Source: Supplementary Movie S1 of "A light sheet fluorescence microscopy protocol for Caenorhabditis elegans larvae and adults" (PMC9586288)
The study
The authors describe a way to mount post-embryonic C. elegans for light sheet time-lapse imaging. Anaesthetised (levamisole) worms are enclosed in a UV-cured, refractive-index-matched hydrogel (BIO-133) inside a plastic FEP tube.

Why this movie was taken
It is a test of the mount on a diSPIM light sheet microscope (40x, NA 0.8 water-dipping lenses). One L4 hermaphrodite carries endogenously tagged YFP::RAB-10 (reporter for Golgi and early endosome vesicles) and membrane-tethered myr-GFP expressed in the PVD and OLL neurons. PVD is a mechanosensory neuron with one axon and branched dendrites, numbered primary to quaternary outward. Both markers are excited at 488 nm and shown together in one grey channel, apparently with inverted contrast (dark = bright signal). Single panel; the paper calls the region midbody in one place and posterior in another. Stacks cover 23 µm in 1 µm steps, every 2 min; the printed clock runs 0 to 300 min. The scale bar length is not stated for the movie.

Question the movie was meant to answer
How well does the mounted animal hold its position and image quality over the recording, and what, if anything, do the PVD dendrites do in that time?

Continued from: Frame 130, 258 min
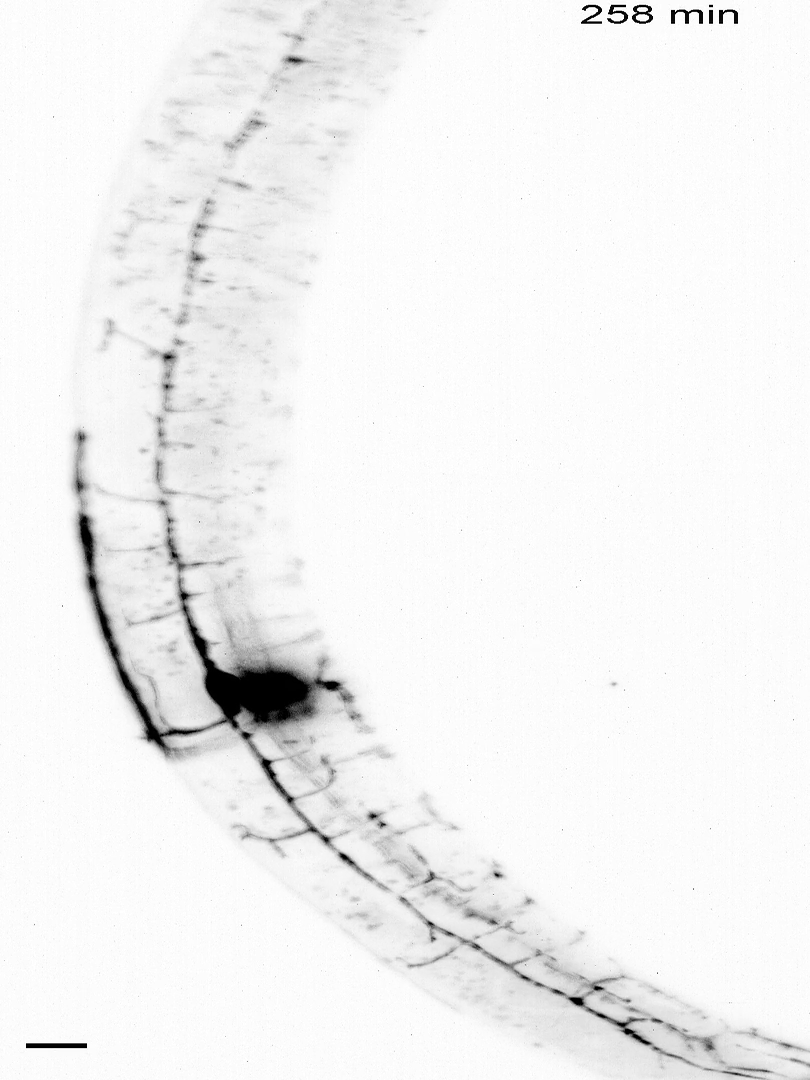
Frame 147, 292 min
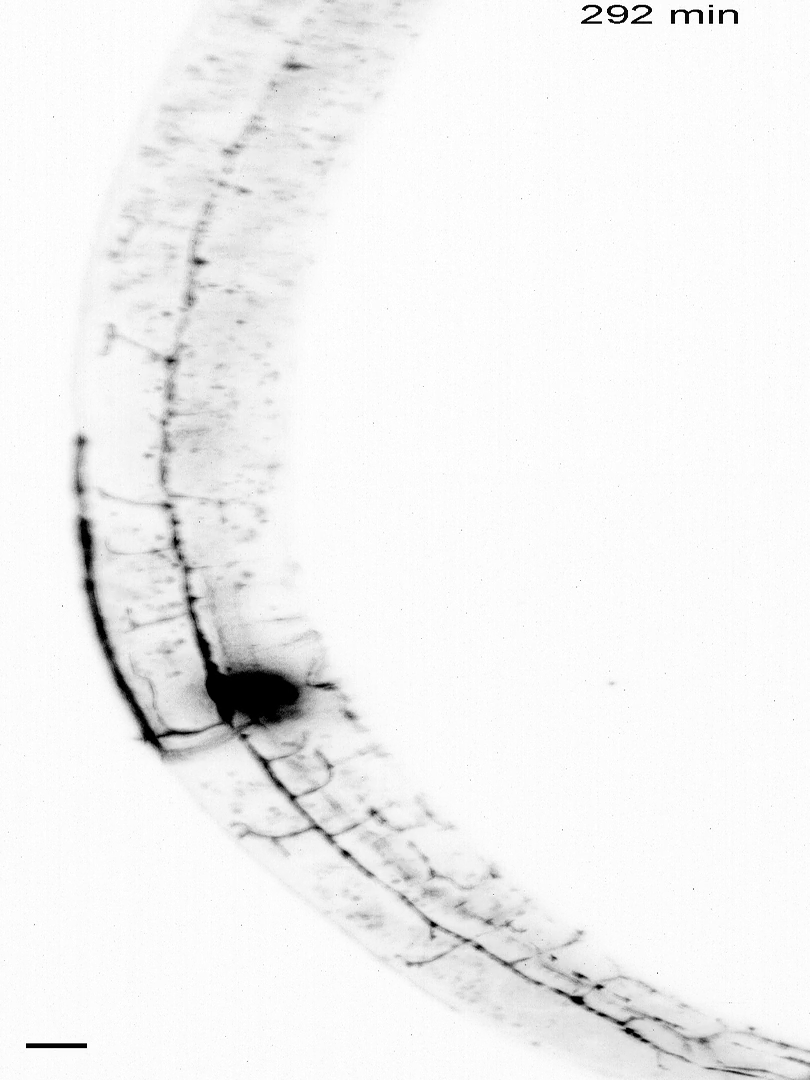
The worm rests until about 284 min, slips slightly tailward at 286 min and recovers by 288 min, then rolls at 292 min with another slight tailward slide, so residual muscle activity had probably eased rather than ended. The PVD soma swings dorsally and merges with the deeper cell body, while the process near the axon's turn opens from the cord, much as in earlier rolls.

The compact anterior bead stays weak until about 268 min and is dark again by 274 min, so its dip was temporary; a fixed varicosity or stalled RAB-10 cluster fits. The nearby oblique dashes persist for many minutes before smoothing with the roll, as expected for a dendrite crossing depth steeply. Puncta keep increasing over the body wall ahead of the soma during the rest, before the roll, so the roll does not cause the rise.

Behind the soma, a dorsal secondary becomes more continuous, while ahead of it dorsal stubs shrink and a ventral tip looks bent again, weakening my case for retraction. The hooked process dorsal to the deeper cell body also changes outline, so its growth remains unproven. Ventral forks persist.

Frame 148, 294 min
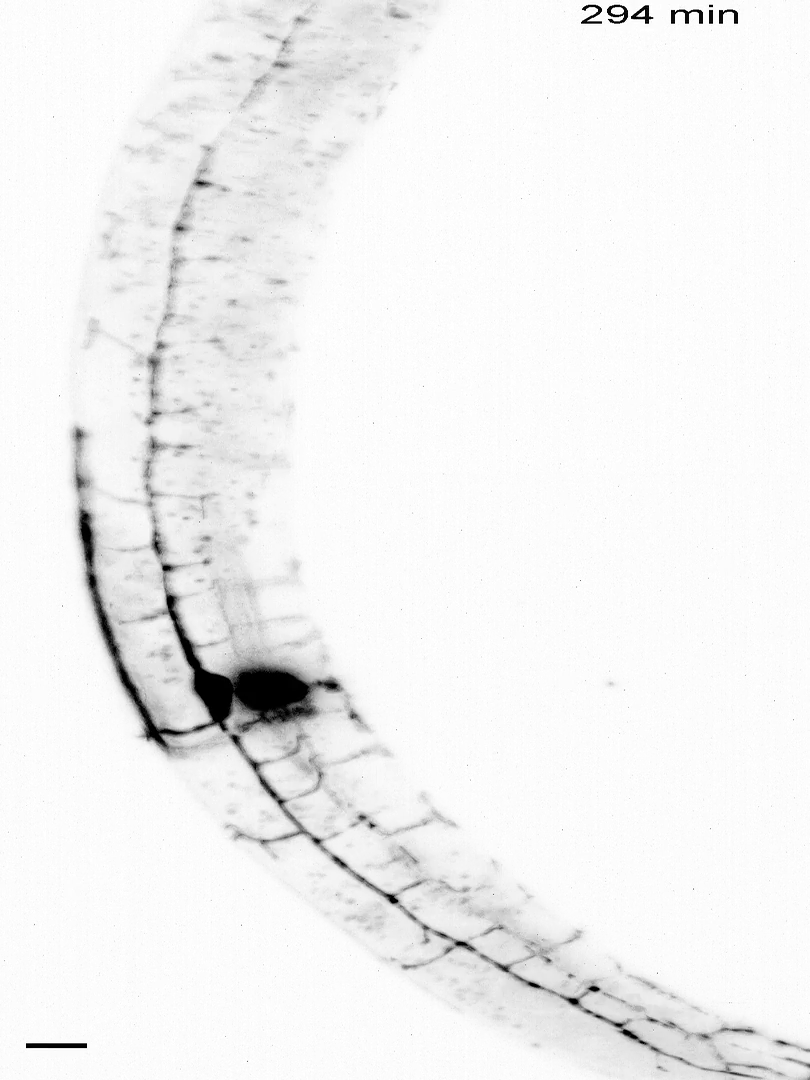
The worm rolls outward within two minutes, undoing the turn seen at 292 min and going well past its resting pose. The PVD soma and the primary dendrite ahead of it swing ventrally, about 17% nearer the cord axon than at rest, a narrow gap opens between the soma and the deeper cell body, and the axon's turn slips slightly headward. Elastic recoil alone would stop at rest, so alternating weak muscle activity is likelier, and the mount restrains the animal without fully suppressing rotation.

Dorsal secondaries ahead of the soma regain stems, several rising from beads on the primary dendrite, so some of those beads are probably branch bases seen end-on rather than RAB-10 clusters. Behind the soma, fragments join into a secondary with a T-shaped end. Dorsal to the deeper cell body, the process keeps its dark base, knob and tailward end, but its forward arm almost vanishes, so the forking reported at 258 min depends on depth. Ventral forks persist, with no clear growth or retraction.

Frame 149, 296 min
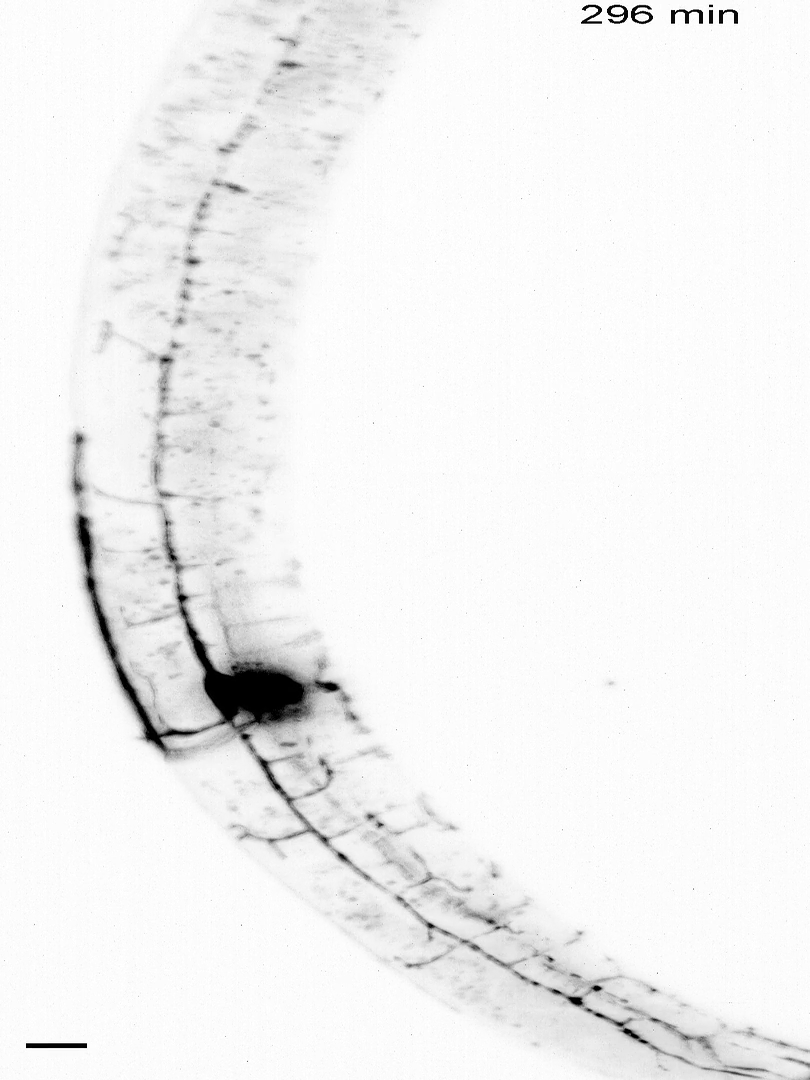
The worm rolls back within two minutes and settles in the pose it held at 290 min, before this bout began. The PVD soma and the primary dendrite ahead of it swing dorsally, the deeper cell body moves slightly ventrally until the two merge at a narrow waist, and the process near the axon's turn opens from the cord, while the cord axon barely moves. A return that stops at the resting pose fits elastic recoil of body and gel after the muscle activity of the two previous turns, though no contraction is caught.

Well ahead of the soma, the primary dendrite is again finely serrated and offset, as it was at rest before the roll, so a dendrite crossing depth steeply fits better than movement during the stack. Several dorsal secondaries there lose the stems seen at 294 min, and behind the soma one loses its T-shaped end, too quickly and too many together for retraction. The hooked dorsal and forked ventral secondaries behind the soma persist, so the arbor shows no convincing remodelling.

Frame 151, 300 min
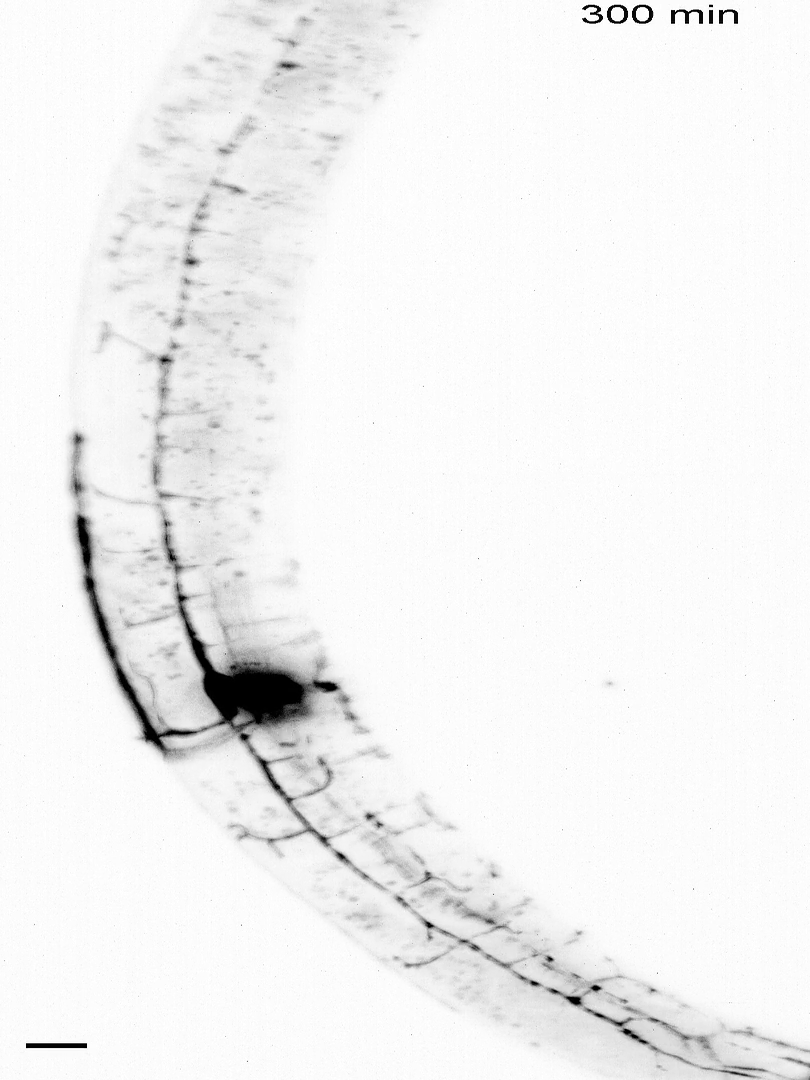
The worm stays in its resting pose to the end of the recording. The PVD soma keeps its contact with the deeper cell body, the process near the axon's turn stays open from the cord, and the axon barely shifts. The pose is almost the one held before the roll of 292 min, so the body and gel have returned elastically and muscle activity has paused again.

The secondaries keep their tips, hooks and forks within these four minutes. Well ahead of the soma, the primary dendrite keeps its beaded look and offset while the worm is still, supporting a dendrite that crosses depth steeply in this pose.

Over five hours, the mount keeps the same region in view with fine branches still resolvable near and behind the soma, but intermittent rolling persists. PVD retains its primary dendrite, axon and posterior secondaries. Well ahead of the soma, several secondaries that were continuous at the start are now faint or broken, and puncta crowd the body wall. Lost focus, altered depth or real dendrite change could explain the fading, so no growth or retraction is demonstrated.

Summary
PVD spreads branched dendrites beneath the epidermis to sense touch and sends one axon into the ventral nerve cord. Levamisole and the hydrogel restrain the worm, so the arbor's displacement mostly reports body movement. The worm drifted slowly for 30 minutes, then rocked about its long axis in both directions, with turns at 32 to 38, 46 to 48, 58 to 66, 74, 96 and 104 min. It rested from about 108 to 284 min apart from slight movements, rolled to both sides at 292 and 294 min, and was back in its resting pose from 296 to 300 min. Between turns it returned to nearly the same pose, which fits an elastic body and gel; several turns overshot that pose, which points to weak residual muscle activity, though no contraction was caught.

The primary dendrite, axon and forked ventral secondaries behind the soma persisted. Well ahead of the soma, several secondaries that were continuous at 0 and 98 min are faint or broken into spots by 220 and 300 min, while puncta multiply across the body wall. The second cell body beside PVD may be PDE, which a PVD myr-GFP promoter also labels in other work (PMC4669152), or the contralateral PVD.

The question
The movie answers the mounting question partly. The axon's turn shifts by about two-thirds of a scale-bar length over five hours, about half of it by 60 min, so the region stays in view. Rotation is not fully suppressed: single turns changed the distance between the primary dendrite and the cord by up to about 20%. Fine branches stay readable behind the soma, but anterior secondaries lose contrast by 220 min, through changed depth, lost focus or real dendrite change; uniform bleaching is unlikely because posterior branches keep their contrast.

The dendrite question is not settled. Stems and tips that vanished often returned with the pose (64, 98, 106, 294 min), so no growth or retraction is convincing. The long rest permits only tentative local remodelling, such as beads that darken and dim in place.

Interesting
Puncta across the body wall are sparse early and roughly double ahead of the soma between 150 and 300 min, mostly while the worm is at rest. RAB-10 endosomes may accumulate in the epidermis under stress, but autofluorescence or a depth change could contribute. I am confident of the increase, not its cause. Separate fluorophores, unlabelled controls and lower light doses would test it.

Anterior secondaries fade or fragment while posterior ones persist, although the primary dendrite there keeps its position across the body, so rolling alone is a poor explanation. This could be local dendrite degeneration, though lost focus is at least as likely; my confidence is low. A cytosolic PVD marker, full stacks and imaging after recovery would distinguish them.

Dorsal to the deeper cell body, a dark base with two thin limbs becomes one knobbed process by about 206 min as the limbs overlap. It could be a neurite of that cell, such as the short dorsal dendrite PDE has in other work (PMC3680500), or PVD branches; its apparent growth is doubtful. Three-dimensional tracing with a separate PDE marker would test this.

